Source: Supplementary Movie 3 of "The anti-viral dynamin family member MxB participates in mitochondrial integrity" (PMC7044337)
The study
MxB is a large GTPase of the dynamin family, known for its induction by interferon and its action against viruses. The authors examine where MxB is located in cultured human cells and liver tissue, and what happens to cells when its level or GTPase activity is altered.

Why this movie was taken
Images of fixed cells show only single moments, so the authors filmed living cells to follow MxB over time. These are Hep3B cells (human hepatoma line) transfected with two constructs: MxB tagged with mCherry (red) and mito-GFP, a mitochondrial marker (shown in white). No drug or interferon treatment is mentioned for this movie. It is a single panel of merged fluorescence, taken at 37 °C on a Zeiss AxioObserver microscope, one frame every 5 min; the printed clock runs from 0.00 to 16.58 h. It is the second of two examples of this co-expression. No scale is given for the movie.

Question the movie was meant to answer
How is tagged MxB distributed in a living cell over many hours, and how does its position relate to that of the mitochondria?

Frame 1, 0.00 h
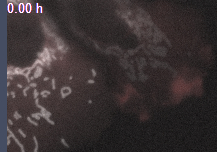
Two Hep3B hepatoma cells are sharing the field, each showing its mitochondria through mito-GFP. Hepatocyte-derived cells constantly reshape these organelles: dynamin-family GTPases drive both division (Drp1) and fusion (mitofusins, OPA1), while microtubule motors distribute them. MxB belongs to the same superfamily, whose members typically assemble into oligomers on membranes or other targets. In other work, MxB has been placed at the nuclear envelope, where it interacts with pore proteins [PMC6264145], and in cytoplasmic puncta. Here it is expressed from a plasmid without interferon, so the movie asks where the tagged protein goes and whether it stays with mitochondria.

At the start, one cell has strong mito-GFP signal, with mitochondria crowded against a dark nucleus and separate rods, short tubules and a ring farther out. That mix suggests a partly fragmented network, though one frame cannot show whether division is under way. Its mCherry haze is faint but clearly above the cell-free background and about half as strong over the nucleus as in the cytoplasm, so it probably carries diffuse MxB too. The neighbour has dimmer, blurred mitochondria packed around its elongated nucleus. Near it, MxB-mCherry forms a few diffuse patches, mostly just beyond the visible mitochondria rather than along them, and no clear MxB rim marks the nucleus. The patches are out of focus, so they could be clustered small assemblies or larger accumulations, and contact with mitochondria remains unresolved.

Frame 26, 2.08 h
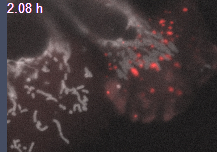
MxB is condensing from a diffuse pool into discrete puncta in the neighbour cell. The first faint spots appear by about 0.67 h, are scattered through the cytoplasm by 1.0 h, and then become more numerous and brighter. At 1.0 h only about one punctum in ten lies against a visible mitochondrion; by 2.08 h about four in ten do, and the largest sit among the mitochondria and along their outward edge. Diffuse MxB rises in this cell until the puncta appear, so accumulating plasmid-driven protein probably contributes, and larger bodies could come from growth or fusion of smaller ones. Proximity does not yet prove contact, and these mitochondria remain closely packed tubules without obvious fragmentation.

The earlier hazy patches now look less like MxB clusters than soluble MxB in thick, moving edge protrusions, since they shift around the cell margin while the puncta form separately.

The other cell forms no clear puncta although its diffuse MxB haze is similarly strong. Cell thickness blurs that comparison, but concentration alone probably does not decide where MxB assembles. Its mitochondria keep rearranging as rods and branched tubules, so this remodelling need not involve visible MxB assemblies.

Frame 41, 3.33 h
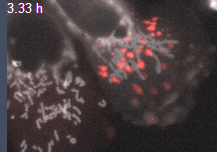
MxB is coarsening: many small assemblies are giving way to fewer, larger bodies. At the cell's flank, a scatter of small spots gathers between 2.67 and 2.92 h and becomes two large bodies, and the group beyond the mitochondria draws into a tight cluster. Capture and fusion would explain this, with MxB from the soluble pool adding to growth. Diffuse MxB in the outer cytoplasm and edge protrusions falls by about a third over this interval while the mito-GFP haze in the same places rises. Thinning alone would dim both, so the growing bodies are probably drawing down soluble MxB.

The mitochondria meanwhile spread from a packed mass into longer, separate tubules reaching outward, probably along microtubules, with better focus helping to resolve them. Large MxB bodies keep their places between them, and one stays at the base of a curved tubule from about 2.92 to 3.33 h. That favours tethering or shared confinement over chance passing, but other bodies sit well away from mitochondria. Growing MxB bodies have not visibly fragmented the network here; the puncta-free neighbour has the shorter rods and rings.

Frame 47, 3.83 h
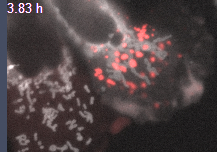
MxB has shifted from rapid coarsening to a nearly fixed array. Most large bodies keep their relative positions for half an hour while mitochondria bend, retract and regroup between them. Near the flank, straight tubules draw into a compact tangle by 3.50 h, yet the adjacent MxB bodies barely move. The curved tubule also separates from the body at its base by about 3.58 h, and that body stays put. This weakens my case for tethering there: contact can be temporary, and something other than that mitochondrion holds the body in place, perhaps cytoskeleton or crowding.

MxB bodies in the outer cluster pack closer together, but touching bodies stay lobed or elongated. The flank pair now looks like several lobes, so it was probably clustering more than full fusion. Such slow rounding suggests viscous or solid-like assemblies.

The ruffling edge still carries diffuse MxB, but the outer cytoplasm and its folds now hold only about half the level seen at 1.5 h, although they are fuller than before in mito-GFP haze. Soluble MxB is therefore still falling as the bodies grow. In the other cell, without clear puncta, mitochondria disperse as short rods.

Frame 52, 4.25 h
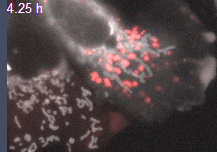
The MxB bodies stay separate while the cell carries them about. The central array travels with the nucleus, keeping most of its spacing, so these bodies are probably embedded in the perinuclear cytoplasm. Contact rarely becomes fusion: two bodies beyond the mitochondria meet by 4.00 h but show two lobes again by 4.25 h, two touching central ones part, and the outer cluster remains branched. This strengthens the case for stiff or solid-like assemblies.

New, dimmer MxB bodies come into view in the outer cytoplasm near 4.00 h and creep inward, even allowing for the shift of the array. Retrograde actin flow behind the restless ruffling edge, or dynein-driven transport, could gather them toward the centre.

Mitochondria move independently: the flank tangle I described opens back into long tubules running between nearly stationary MxB bodies, so that compaction was reversible. In the other cell, longer, looped tubules reappear among the rods, so its fragmented look is also changeable, probably through ongoing fusion and division.

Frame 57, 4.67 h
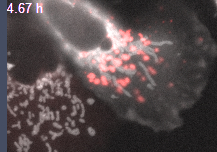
The cell with MxB bodies is spreading. Its thick, rounded edge protrusions subside, and a broad, thin lamella is out by 4.67 h, probably through actin-driven extension. The MxB bodies do not follow. They shift slightly rearward with the nucleus while the central ones pack closer among perinuclear mitochondria, which brighten, perhaps because that region thickens or mito-GFP accumulates.

MxB is still clustering more than merging. The three-body string near the flank folds into a compact group by 4.58 h but keeps its lobes, so adhesion with little flow still fits. The thin lamella holds only a few faint spots. Its MxB haze drops to about a fifth of the level at 1.5 h, whereas its mito-GFP haze does not drop. Flattening would lower both, so most of this fall is probably real depletion of soluble MxB into the bodies.

One mitochondrial tubule ends as a straight rod separate from the perinuclear mass, through fission or movement out of focus, with no MxB body marking its free end. The other cell, whose MxB haze remains diffuse and undiminished, shifts from longer tubules back to short rods and rounded mitochondria, so visible MxB bodies are not required for that change.

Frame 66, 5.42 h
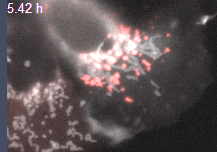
MxB bodies are being gathered inward and packed around the nucleus, still without clear merging. One small body near the leading edge moves steadily inward from 4.67 to 5.42 h, slowing as it leaves the margin. Retrograde actin flow fits this slowing, though dynein remains possible. The flank clusters tighten but keep their lobes, again suggesting stiff assemblies that adhere.

The mitochondria draw back into loops and tangles among these bodies. One MxB body stays at the outer tip of a mitochondrial bundle from about 4.83 h while the tubules rearrange, so some contacts may last longer than others.

The lamella keeps ruffling and advances toward the neighbour, raising a thick fold beside it by 5.42 h. That fold is rich in mito-GFP haze but nearly free of MxB. Soluble MxB in the outer cytoplasm is down to about a tenth of its 1.5 h level, so the bodies probably hold most of it.

The other cell's mitochondria continue changing among rods, rings and C shapes without visible MxB bodies. From 5.25 h its cytoplasmic mito-GFP haze, steady until then, begins to climb, roughly doubling by 5.42 h, and its nucleus brightens too. Its MxB haze gains only about a quarter, so thickening explains part at most; mito-GFP may be entering from the punctate cell.

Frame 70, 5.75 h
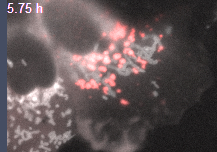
The two cells are probably fusing, because each is gaining the other's soluble contents. The ruffling fold pushes against the neighbour from 5.50 h and takes on diffuse mCherry signal by 5.67 h. By 5.75 h mito-GFP haze in the neighbour's cytoplasm has risen to about three times its level at 5.17 h, and its nucleus has brightened as well, although it looks darker by contrast with that cytoplasm. In the opposite direction, the depleted lamella regains MxB haze as the neighbour's begins to fall. Fusion, or a wide cytoplasmic bridge, explains this two-way exchange; one cell sliding over the other would add haze at the overlap but would not lower the neighbour's MxB. Similar haze now surrounds both nuclei, though a dark notch still separates the cells at their outer edge.

The MxB bodies have not crossed. They move with their nucleus toward the neighbour, keeping their spacing and lobed clusters, as expected if perinuclear cytoplasm holds them. Mitochondria around them lose their dense glare and rearrange, the outer bundle opening into a loop and then tangling, while nearby MxB bodies barely shift relative to one another.

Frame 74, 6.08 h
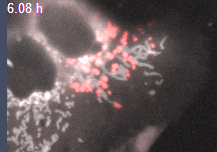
The two cells now behave like one continuous cytoplasm. The ruffling fold flattens and the exchange of haze slows: mito-GFP haze on the formerly puncta-free side levels off from about 5.8 h, its MxB haze settles slightly below its old level, and MxB haze in the lamella has recovered to about three times its minimum. Such reciprocal levelling within about half an hour is what soluble proteins would do after fusion. The last dark notch between the cells closes by 5.92 h. Short, bright mitochondria like those of the puncta-free cell then appear beyond its former edge and, by 6.08 h, in the strip between the nuclei. This suggests early organelle mixing, although overlap could look similar. The large MxB bodies stay on their own side.

Most MxB bodies keep their arrangement, but a two-lobed one presses against a round neighbour, then separates by 6.00 h and ends up framed by a mitochondrial loop, again showing contact without merging. Mitochondria send tubules outward, and one reaches the outlying MxB body by 6.08 h. That body was already there, so the mitochondrion came to it, and the contact may prove transient.

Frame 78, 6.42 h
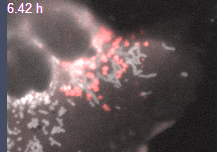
The evidence for fusion grows: short, bright mitochondria like those of the puncta-free cell now reach the nearest MxB cluster, with bright spots against or over its flank from 6.25 h and still there at 6.42 h. Organelle mixing in shared cytoplasm would explain this, although overlapping cells remain possible. The MxB bodies show no matching dispersal into the other side. They drift together with the nucleus and stay lobed, so they are probably still held in the perinuclear cytoplasm.

The mitochondrial contact with the outlying MxB body has proved transient: the tubule withdraws by about 6.25 h while the body keeps its place in the array. A second thin tubule probes outward beside the two-lobed body, then shortens by 6.42 h. Farther out, one mitochondrion runs quickly into the lamella until about 6.25 h, probably kinesin-driven on a microtubule, then stalls and looks rounder, with no MxB body attached. The lamella itself spreads as its thick edge bulge flattens into a thin, ruffling fold.

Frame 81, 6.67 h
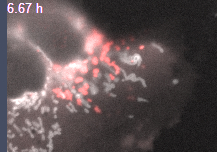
The joined cytoplasm is probably still mixing mitochondria. Bright, short ones like those of the puncta-free cell now appear deeper among the MxB bodies: one spot beside the three-lobed cluster at 6.50 h, then a rod across the flank cluster at 6.58 and 6.67 h. The strip between the nuclei also narrows to a thin line, as expected if nuclei gather in a shared cytoplasm, which in other syncytia depends on microtubules and dynein. Overlap is becoming less likely.

MxB is still adhering end to end. Two rows of bodies beyond the nucleus meet by 6.58 h and form one beaded, curved chain by 6.67 h, so firm attachment without rounding still fits. The rest travels with the nucleus.

Mitochondria reorganize much faster. The outer tangle compacts, then within about five minutes curls into a tight, bright coil, leaving a wavy tubule apparently separate, through fission or simple uncoupling. No large MxB body marks the gap. A peripheral rod nearly touches the outermost MxB body at 6.58 h, then parts from it.

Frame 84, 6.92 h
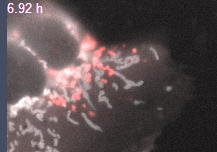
The mitochondria are extending again while the MxB array stays almost rigid. From 6.75 h, blurred mitochondria between the bodies draw out into tubules directed toward the lamella, and by 6.92 h several reach past the outermost bodies, probably along microtubules. The tight coil opens into a long hairpin loop within five minutes, so it was folding rather than fragmentation; a small MxB spot appears to stay with the loop. The wavy tubule folds, then straightens with its inner end at the tip of the beaded MxB chain, a possible contact that needs longer following.

The chain keeps its bends as it drifts rearward with the nucleus, so its links resist relaxation. Just beyond it, two small bodies join into one elongated body by 6.92 h, again end to end.

The bright mitochondrion over the flank cluster proves temporary: it shrinks to a spot, then clears the centre by 6.83 h. On the formerly puncta-free side, rods lengthen into branched tubules, probably tipping toward fusion. Faint MxB spots also appear along the nucleus's far side, newly formed or newly in focus.

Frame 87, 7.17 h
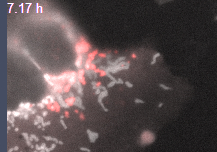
MxB keeps linking bodies without rounding them, but the bodies are starting to shrink. Two separate bodies beside the nucleus meet end to end by 7.08 h and stay a lobed column, while the beaded chain keeps its bends as the array moves rearward with the nucleus. The area covered by MxB bodies nevertheless falls by about a fifth from 6.92 to 7.17 h. The flank cluster and chain both shrink somewhat, with mitochondria still well resolved, so early disassembly is more likely than defocus. The chain-tip contact has lasted: one tubule keeps its inner end there through 7.17 h, even as its outer part folds and leaves a short rod, probably by fission. That break is away from the chain.

Farther out, a long mitochondrion thickens at one end and collapses into a compact blob within about ten minutes, without a visible MxB body attached. On the formerly puncta-free side, tubules become beads by 7.08 h, then partly rods again, so the shift toward fusion I suggested was brief.

Bright mitochondria curl over the flank cluster, and one lies against the central MxB group by 7.17 h, further supporting organelle mixing. A margin fold is apparently replaced by a rounded bulge carrying diffuse mCherry, so soluble MxB is present there again.

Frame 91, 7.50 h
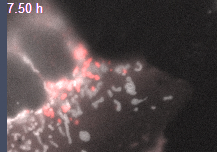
The mitochondria are shifting from a connected bundle to separate short pieces, while the MxB array keeps its layout but loses material. The outer bundle contracts into a dense mass by 7.33 h, then resolves within five minutes into curved tubules and rods. One long curved tubule then apparently winds into a compact coil by 7.50 h. Drp1-driven fission probably contributes, though the bundle may have held pieces that were already separate. Most of these rods lie away from MxB bodies.

The area of MxB bodies falls by another fifth. The flank cluster, the three-lobed cluster and the chain all shrink in place rather than disperse, as expected if MxB is leaving the bodies for the soluble pool.

The chain-tip contact I described as lasting has ended: the mitochondria have withdrawn by 7.42 h, while the chain keeps its bends. It held for roughly half an hour, so it was longer than a chance passing but not permanent. Meanwhile the outermost MxB body moves inward faster than the array drifts, and by 7.50 h lies against a mitochondrial clump, a new contact.

The collapsed mitochondrial blob has rounded up rather than reopened, suggesting swelling or tight coiling, again without visible MxB. Near the flank cluster, paired long tubules extend outward, so fragmentation is local rather than cell-wide.

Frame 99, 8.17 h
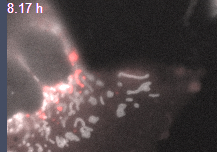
MxB bodies continue to disassemble while the outer mitochondria cycle through joining, breaking and compaction. The area of MxB bodies drops by more than a quarter between 7.50 and 8.17 h, and the flank and three-lobed clusters are reduced to small remnants. The mitochondria stay as sharply resolved as before and diffuse MxB in the lamella rises a little, so movement out of focus is not enough to explain the loss. The beaded chain keeps its hook as it follows the nucleus.

The outer coil and nearby curved pieces open into long tubules by 7.58 h and form a branched-looking group by 7.75 h. From 7.83 h many mitochondria nearer the nucleus become short, rounded blobs, yet a long tubule persists farther out, so the rounding is local, probably from fission plus coiling. The rounded blob I thought might be swollen reopens into a tangle by 7.75 h, which favours reversible coiling. The outermost MxB body stays beside the rearranging outer mitochondria until about 7.92 h, then only a faint spot apart from them remains: another temporary contact.

The lamella's pointed extension gives way to rounded bulges carrying mCherry haze, again showing MxB outside the large bodies. Another cell's spiky processes enter nearby.

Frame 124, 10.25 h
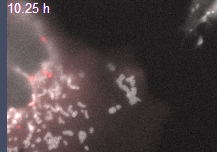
MxB bodies are lost quickly, leaving a few small, mostly round ones. By 9.0 h they cover about a third of their area at 8.17 h, and by 10.0 h about a quarter. The beaded chain shortens into a compact column by 8.50 h and is replaced by separate rounded bodies by 8.83 h. The large body beside the nucleus shrinks to a small spot by about 9.50 h. Nearby mitochondria stay sharp and diffuse mCherry strengthens both in the lamella and around the nuclei, so MxB is probably dissolving back into the soluble pool rather than only leaving focus or being degraded. Dilution by cell fusion does not explain it: soluble MxB around the bodies rose at fusion and is still rising. Conditions that set MxB solubility have probably changed; the related MxA also forms condensates that disassemble and re-form when osmolarity changes [PMC9655878]. Bodies that resisted rounding for hours can thus disassemble within an hour or two.

Mitochondria change on their own schedule. The dense perinuclear mass loosens into short tubules by 9.92 h. An outer group coils, breaks into pieces and rings, then gathers into a branched chain by 10.25 h, with no MxB body attached. The lamella spreads until about 9.17 h, then withdraws as another cell enters nearby.

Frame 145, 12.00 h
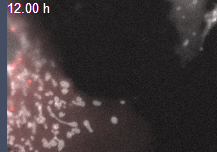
MxB loss has levelled off: about half a dozen small, round bodies persist around the nuclei for nearly two hours, with almost constant total area, while diffuse mCherry keeps rising. If concentration alone set assembly, more soluble MxB should make the bodies grow, so the remaining ones probably have a stable core or soluble MxB now has a higher solubility limit. Two touching bodies beside the nucleus separate by 10.50 h, and the outer one stays round in cytoplasm largely clear of mitochondria. Other bodies remain near the nuclear margin while neighbouring mitochondria rearrange, so position still follows perinuclear cytoplasm rather than a particular mitochondrion.

The outer mitochondrial chain breaks into curved pieces by 10.50 h and mostly rounded ones by 10.83 h, probably by fission, with no MxB body at the breaks. As the upper lamella retracts, these pieces are drawn inward along its increasingly concave edge. By 12.00 h most mitochondria are short, yet one forms a long, thin tubule with a swollen outer end, perhaps pulled by a motor or narrowing before division.

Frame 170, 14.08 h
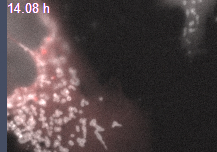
The MxB bodies are still turning over, while two nuclei settle side by side in what is probably one shared cytoplasm. Only a thin strip with mito-GFP and MxB haze separates these nuclei, and a mitochondrion sits in it at 13.75 h. This fits the fusion I proposed, although closely apposed cells are not formally excluded.

Two MxB bodies near the nuclear junction form an elongated patch by 12.33 h, then a single round body by 12.67 h that stays at the junction. They probably coalesced, so MxB assemblies can flow at this stage, unlike the earlier lobed chains. Two bodies farther out in the cytoplasm fade by 14.08 h while diffuse MxB persists, suggesting slow dissolution, or drift out of focus, rather than the full plateau I described.

Mitochondria lengthen into curved tubules around 13.42 h, then look mostly short and rounded again, without MxB bodies marking most of them. The nuclei, bodies and mitochondria shift together as the rear margin draws in and the concave front margin fills with thin lamella.

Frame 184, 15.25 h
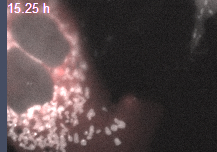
MxB is being reduced to one dominant body at the nuclear junction. The body beside the upper nucleus is lost from view by about 14.50 h, the small one among the mitochondria by 14.67 h, and the one near the lower nuclear margin fades by 14.83 h. Diffuse MxB and the junction body persist. The junction body stays about the same size through 15.0 h, so it is not visibly growing at the others' expense (Ostwald ripening); their MxB probably returned to the soluble pool. Its broader outline at 15.25 h may be defocus rather than growth.

That body moves with both nuclei as they advance toward the lamella, so it is probably held in the cytoplasmic pocket between them. A mitochondrion slides deeper into the thin internuclear strip by 14.83 h, while others crowd against the lower nucleus.

Farther out, mitochondria fold together, extend a thin tail at 15.08 h, then become separate short pieces by 15.25 h, probably through fission, with no MxB body there. The lamella advances early, then raises a rounded, MxB-hazy bulge.

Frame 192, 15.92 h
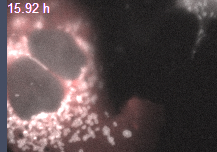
The last MxB body persists without growing. It looks compact again by 15.50 h, which supports defocus as the cause of its earlier broad outline, and it stays small beside the upper nucleus through 15.92 h. Diffuse MxB remains visible throughout the cytoplasm, so loss of the smaller bodies has left most of the protein soluble.

The body travels with both nuclei as they advance together toward the lamella, while mitochondria crowd into its pocket. Their arrangement changes around it, so the nuclear junction still predicts its position better than any one mitochondrion. The upper nucleus becomes notched beside these mitochondria by 15.67 h, perhaps through cytoskeletal pressure or crowding.

Farther out, clustered mitochondria separate by 15.50 h. One stretches into a rod by 15.67 h, then rounds up with a paler centre by 15.83 h, probably by curling or swelling, with no MxB body attached. The adjacent lamellar fold still carries MxB haze.

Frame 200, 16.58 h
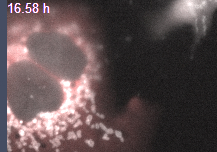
The cell ends with most visible MxB diffuse in the cytoplasm and one small body still at the nuclear junction. Mitochondria move around that body while it keeps its place, so the junction remains the better predictor of its position. It looks paler at 16.58 h, but bright neighbours and slight defocus prevent calling this dissolution.

The mitochondrion between the nuclei draws away from its upper end by 16.17 h and leaves the strip by 16.25 h, as a bright clump appears at the junction. It probably slid out there along microtubules. Faint MxB signal remains in the strip, so it is not tied to that mitochondrion, though cytoplasm and nuclear envelope cannot be separated here. The upper nucleus loses its notch, so that indentation was reversible.

Farther out, the rounded mitochondrion meets its neighbours and they form a beaded chain by 16.50 h, favouring curling over lasting swelling; fusion is unproven. No MxB body marks the joins.

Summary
MxB cycled between a soluble cytoplasmic pool and assembled bodies, while mitochondria were remodelled on a faster schedule. MxB began diffuse in one Hep3B cell, formed puncta from about 0.67 h, and coarsened into large bodies by 3.33 h. Soluble MxB in that cell's outer cytoplasm meanwhile fell to about a tenth of its 1.5 h level by 5.4 h, so the bodies probably took up most of it. They mostly adhered into lobed clusters and a beaded chain (6.67 h) rather than rounding up, and they moved with the perinuclear cytoplasm. From about 5.25 to 5.9 h this cell very probably fused with a neighbour that carried diffuse MxB but no clear bodies: mito-GFP haze rose in the neighbour while MxB haze returned to the depleted lamella, and the neighbour's short mitochondria later appeared among the MxB bodies. The bodies kept their layout at first, then shrank from about 7 h, losing some four fifths of their area by 9 h while diffuse MxB rose. About half a dozen small ones remained from 10 to 12 h, and one by about 15 h, near two adjoining nuclei. Two bodies apparently coalesced near 12.67 h, so their material state probably changed. Throughout, mitochondria extended, coiled, broke and rejoined, mostly without visible MxB at those sites.

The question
The movie answers this partly. Tagged MxB is cytoplasmic, as a diffuse pool and as bodies whose number and size change greatly (0.00, 4.67, 10.25 and 16.58 h). Puncta arise mostly away from mitochondria (about one in ten against one at 1.0 h) and come to lie among perinuclear mitochondria, with about half against one by 3 to 4 h; growth of the bodies and spreading of the network contribute to that rise. Where single contacts could be followed, they were mostly temporary: a tubule touched and left an outlying body between 6.08 and 6.25 h, and a chain-tip contact lasted about half an hour until 7.42 h. Contacts in the crowded centre could not be followed. MxB does not outline mitochondria, and its bodies follow the perinuclear region better than any one mitochondrion. Widefield resolution cannot separate proximity from tethering or reveal small assemblies, and overexpression and fusion complicate generalizing from this example.

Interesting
1. MxB bodies dissolved while soluble MxB was rising, so neither dilution nor falling expression explains it. Fusion is not required either: in the two companion movies, bodies formed from about 1 h and were almost gone by 12 h in one cell, and formed near 7.5 h and largely dissolved by about 11 h in the other, without a visible fusion partner. The puncta-free cell here also held abundant diffuse MxB. Something besides concentration probably sets assembly, perhaps GTPase cycling, a partner, or cell state. I am confident of the loss and unsure of the cause. Test: photoconvertible wild-type and GTPase-mutant MxB, following bodies and soluble pool together, with and without induced fusion.

2. The cells very probably formed a syncytium. The neighbour's nucleus, dark and steady until 5.17 h, gained mito-GFP haze from 5.25 h together with its cytoplasm, probably unimported reporter arriving from its partner, while MxB moved the other way. A wide bridge is hard to exclude. Test: mix separately labelled cells, with a membrane marker and cytoplasmic photobleaching.

3. Mitochondria often coil into compact clumps and reopen within minutes (6.67 to 6.92 h), so some apparent fragmentation is folding. I am fairly confident of the coiling; its driver is unknown. Test: fast volumetric imaging with Drp1, actin or microtubule perturbation, comparing cells with and without MxB.

